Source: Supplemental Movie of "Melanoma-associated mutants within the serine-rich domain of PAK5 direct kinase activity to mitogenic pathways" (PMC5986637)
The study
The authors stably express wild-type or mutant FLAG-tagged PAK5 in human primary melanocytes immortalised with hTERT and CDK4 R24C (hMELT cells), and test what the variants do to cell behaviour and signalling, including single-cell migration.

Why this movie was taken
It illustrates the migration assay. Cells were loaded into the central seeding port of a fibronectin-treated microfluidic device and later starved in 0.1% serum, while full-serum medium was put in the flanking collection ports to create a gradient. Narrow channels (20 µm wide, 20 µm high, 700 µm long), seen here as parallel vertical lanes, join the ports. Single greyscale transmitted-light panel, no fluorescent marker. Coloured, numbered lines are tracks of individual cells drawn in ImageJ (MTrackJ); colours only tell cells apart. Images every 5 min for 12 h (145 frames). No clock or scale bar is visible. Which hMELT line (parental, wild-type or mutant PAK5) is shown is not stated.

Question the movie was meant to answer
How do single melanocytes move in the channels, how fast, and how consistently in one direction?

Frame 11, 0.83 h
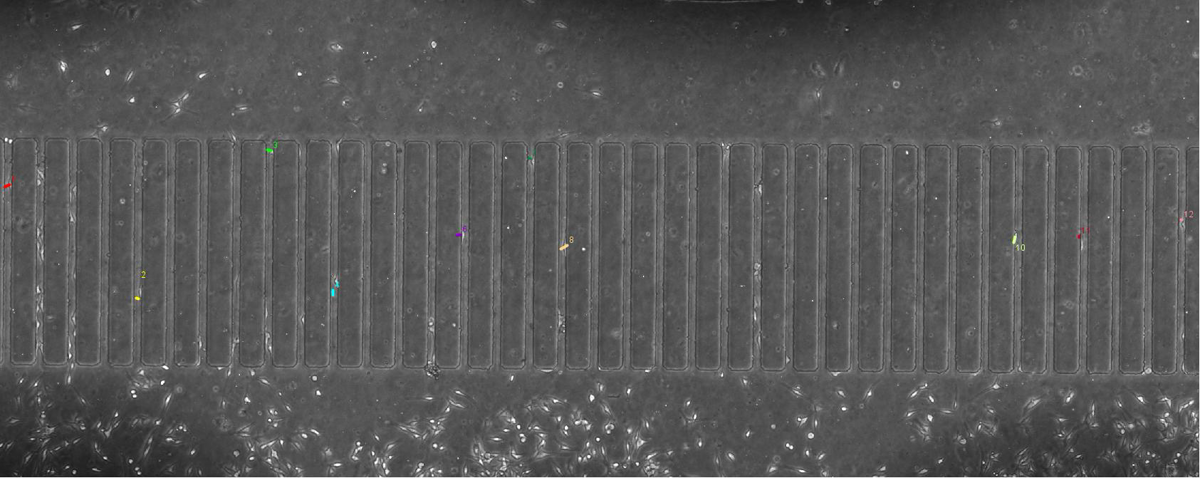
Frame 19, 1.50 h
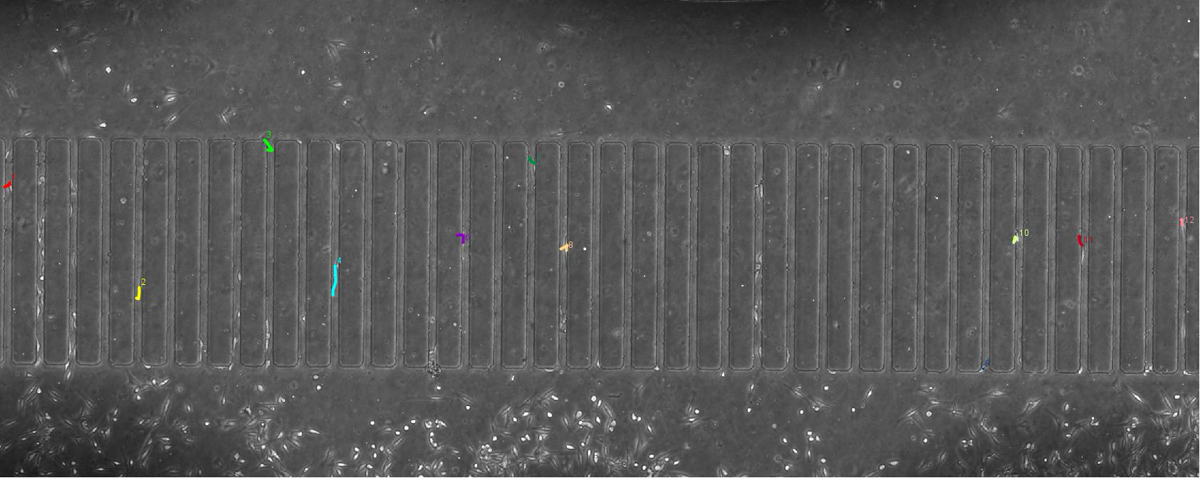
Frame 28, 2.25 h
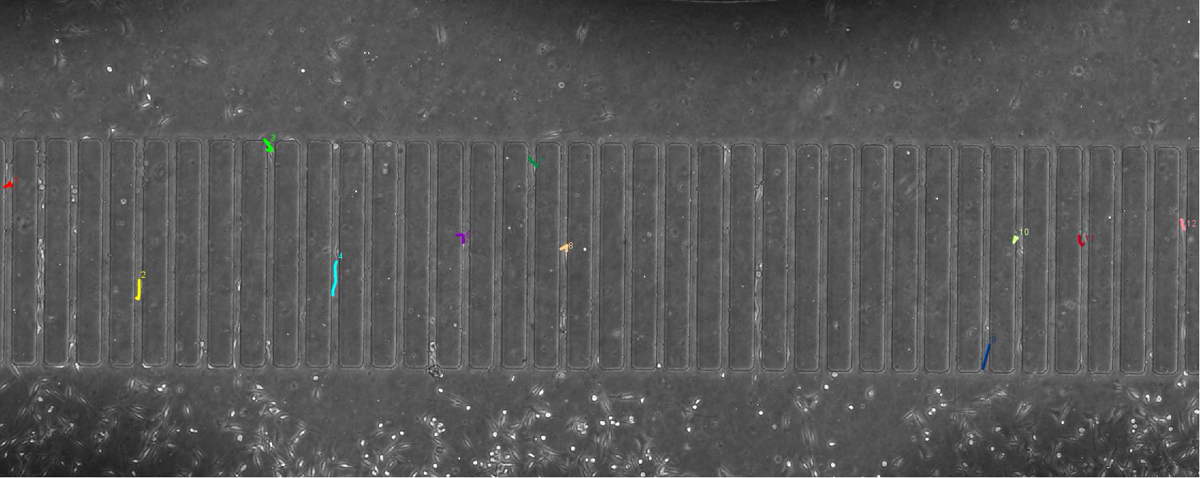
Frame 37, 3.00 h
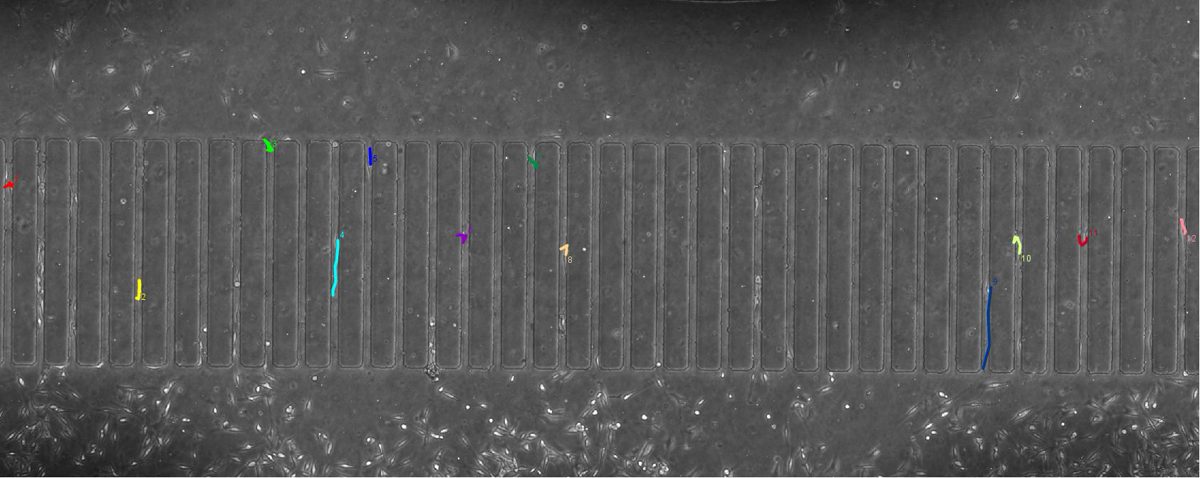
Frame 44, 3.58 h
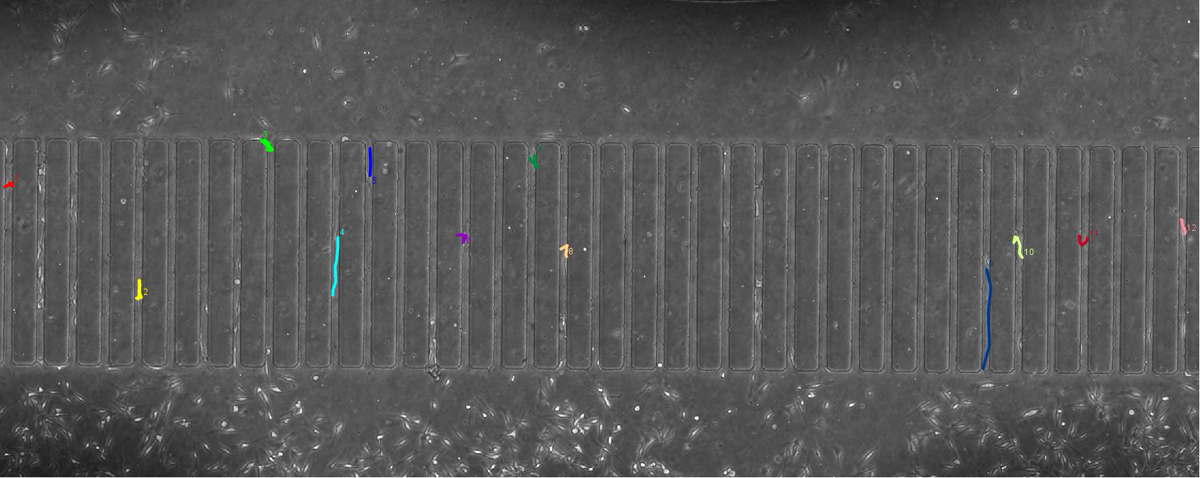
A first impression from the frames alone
Neighbouring melanocytes collapse together, patch by patch, then re-spread. Seen: after general spreading, spindle-shaped cells become compact and bright between about 1.33 and 1.75 h. Cells within one patch change within about ten minutes, but patches differ in timing, and most re-elongate by about 2.67 h. Cells in some channels shorten in the same period. Inference: a single temperature or medium change should act on all patches at once. The stagger suggests either a front moving through the medium or a signal passed between neighbours, such as calcium, ATP or mechanical coupling, that triggers actomyosin contraction. The background does not predict it.

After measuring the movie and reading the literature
Some melanocytes round up together, then re-spread
About 80 minutes into one movie, cells across the melanocyte seeding chamber became restless within a few frames and a minority pulled in to bright balls that had mostly re-spread by about three hours; the shared timing points to an outside trigger, but what it was is untested.

The limits come first. There is one movie, without a replicate, medium tracer or temperature record. The cause could not be tested, and the pooled front test has no control windows.

What is seen: melanocytes in the seeding chamber spread during the first hour. About 80 minutes in, some withdraw their arms and become bright balls. Compact bright cells rise from 13-16 to 29 by frame 19 and up to 35 by frame 28. Against 227 detected cells the net excess is only about 15-20, so this is a minority. Half of the excess remains at frame 33, and baseline returns at about 37-39, later than the first reader said.

A wider change accompanies the rounding. Shape change jumps at frames 16-17 in both halves of the chamber without a focus or stage jump. It is the largest step of the 12 hours and all 15 of 15 blocks take part; a separate changepoint test places 12 of 15 at frames 16-18, with two blocks not fitting. The upper port shows no step at 17, but three of its six blocks rose earlier, so it is an imperfect control.

Does the event pass between neighbours? The evidence is mixed. Rounding onsets are unclustered at six of six radii, and the closest non-overlapping range shows no similarity in four of four variants. Yet similarity appears at 25-50 px before position is removed, in two of four block settings, and at 45-80 px in three of four variants. Four of ten isolated cells changed most at frames 16-19, much like 39 of 104 crowded ones. Neighbour signalling is not needed for the common step, but it is not excluded.

Does a front pass? Two of six analyses say cells near the channel mouths lead; four show no such trend. I therefore favour a shared external trigger (about 70%) and give serum arriving through the channels about 35%. The Methods support serum in the outer ports before imaging, but the Results mention 36 hours, and nothing links serum to rounding here. Handling or temperature and bulk mixing remain open.

The text read, Figure 3 and the supplement do not report this. Serum and LPA effects on melanoma cell movement are known; one of those papers saw no LPA effect on random motility. What remains is a description of one transient episode, of modest interest. Whether it altered the tracked channel cells was not measured; channel activity rose only gradually.

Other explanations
1. Cell-to-cell signal (calcium, ATP, mechanical coupling), about 20%. For: local clusters by eye; similar times at 10-25 px (p<0.001, windows partly overlap) and 25-50 px without overlap (p 0.038, position not removed); block neighbours alike in 2 of 4 settings (p 0.0125, 0.038 against 0.11, 0.20); residual similarity at 45-80 px in 3 of 4 variants (p 0.003, 0.000, 0.012, 0.41). Against: no similarity at the closest non-overlapping range, 19/25-45 px, in 4 of 4 variants (p 0.44-0.73); tracked rounding onsets unclustered at 6 of 6 radii (p 0.11-0.84); lone cells take part. Not excluded; a mix of shared trigger and local coupling is possible.

2. Temperature, CO2, lid or plate handling, about 20%. For: near-common timing; 4 px early drift and round cells at frame 1 suggest recent handling. Against: no jump in position or focus at 16-17. A true inward lag would speak against heat, but that lag holds in only 2 of 6 analyses. No log to test it.

3. Bulk flow or mixing in the seeding port, about 15%. For: sideways differences (radial fit p<0.01 in 3 of 4 settings, R2 only 0.09-0.47; columns). Against: no common drift seen by eye at 16-19 (not measured).

4. Artefact of frame gap, focus or display, about 3%: activity stays raised for about 20 frames, sharpness and background steady, and rounding is visible.

5. Mitosis or an unlisted cause such as the end of spreading, about 7%: activity also crept up before the step.

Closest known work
Nearest opened: PMC4196730 (passages): human melanoma cells on serum/LPA gradients in a chamber; migration up the gradient. Same: melanocytic cells meeting serum. Differs: no transient rounding in the passages read; tumour cells. 
PMC3237609 (passages): serum and LPA inhibit B16F10 transwell migration, authors propose pseudopod retraction. This partly counts against my reading: LPA had no detectable effect on random motility in low-density time-lapse, and the effect did not depend on Rho kinase. 
Abstract only: PMC10165398 (interphase rounding), PMC7021812 (receptor-RhoA rounding in neuroblastoma), PMC3118187 and PMC4596573 (chemotaxis devices). 
Left as new: only the description of one transient, chamber-wide episode in immortalised human melanocytes; rounding and serum responses themselves are known.

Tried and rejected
Median-filter detector returned nothing, replaced in a check. Linear front on tracked onsets: R2 0.003; x rho 0.01, y rho 0.04. Block onsets versus y: no trend. Radial front: p 0.007, 0.197, 0.000, 0.007, centre shifts 600-740 and per-cell best centre is 900: not claimed. Per-cell first onset versus y: none. Block crossing versus y: p 0.27-0.35, controls uninformative (3-10 valid blocks). Bright-pixel area did not mark the event. Early rise in the upper port (frames 10-15) would fit a downward front, but an image shift disturbs frame 12, so not used. A check was an empty call.

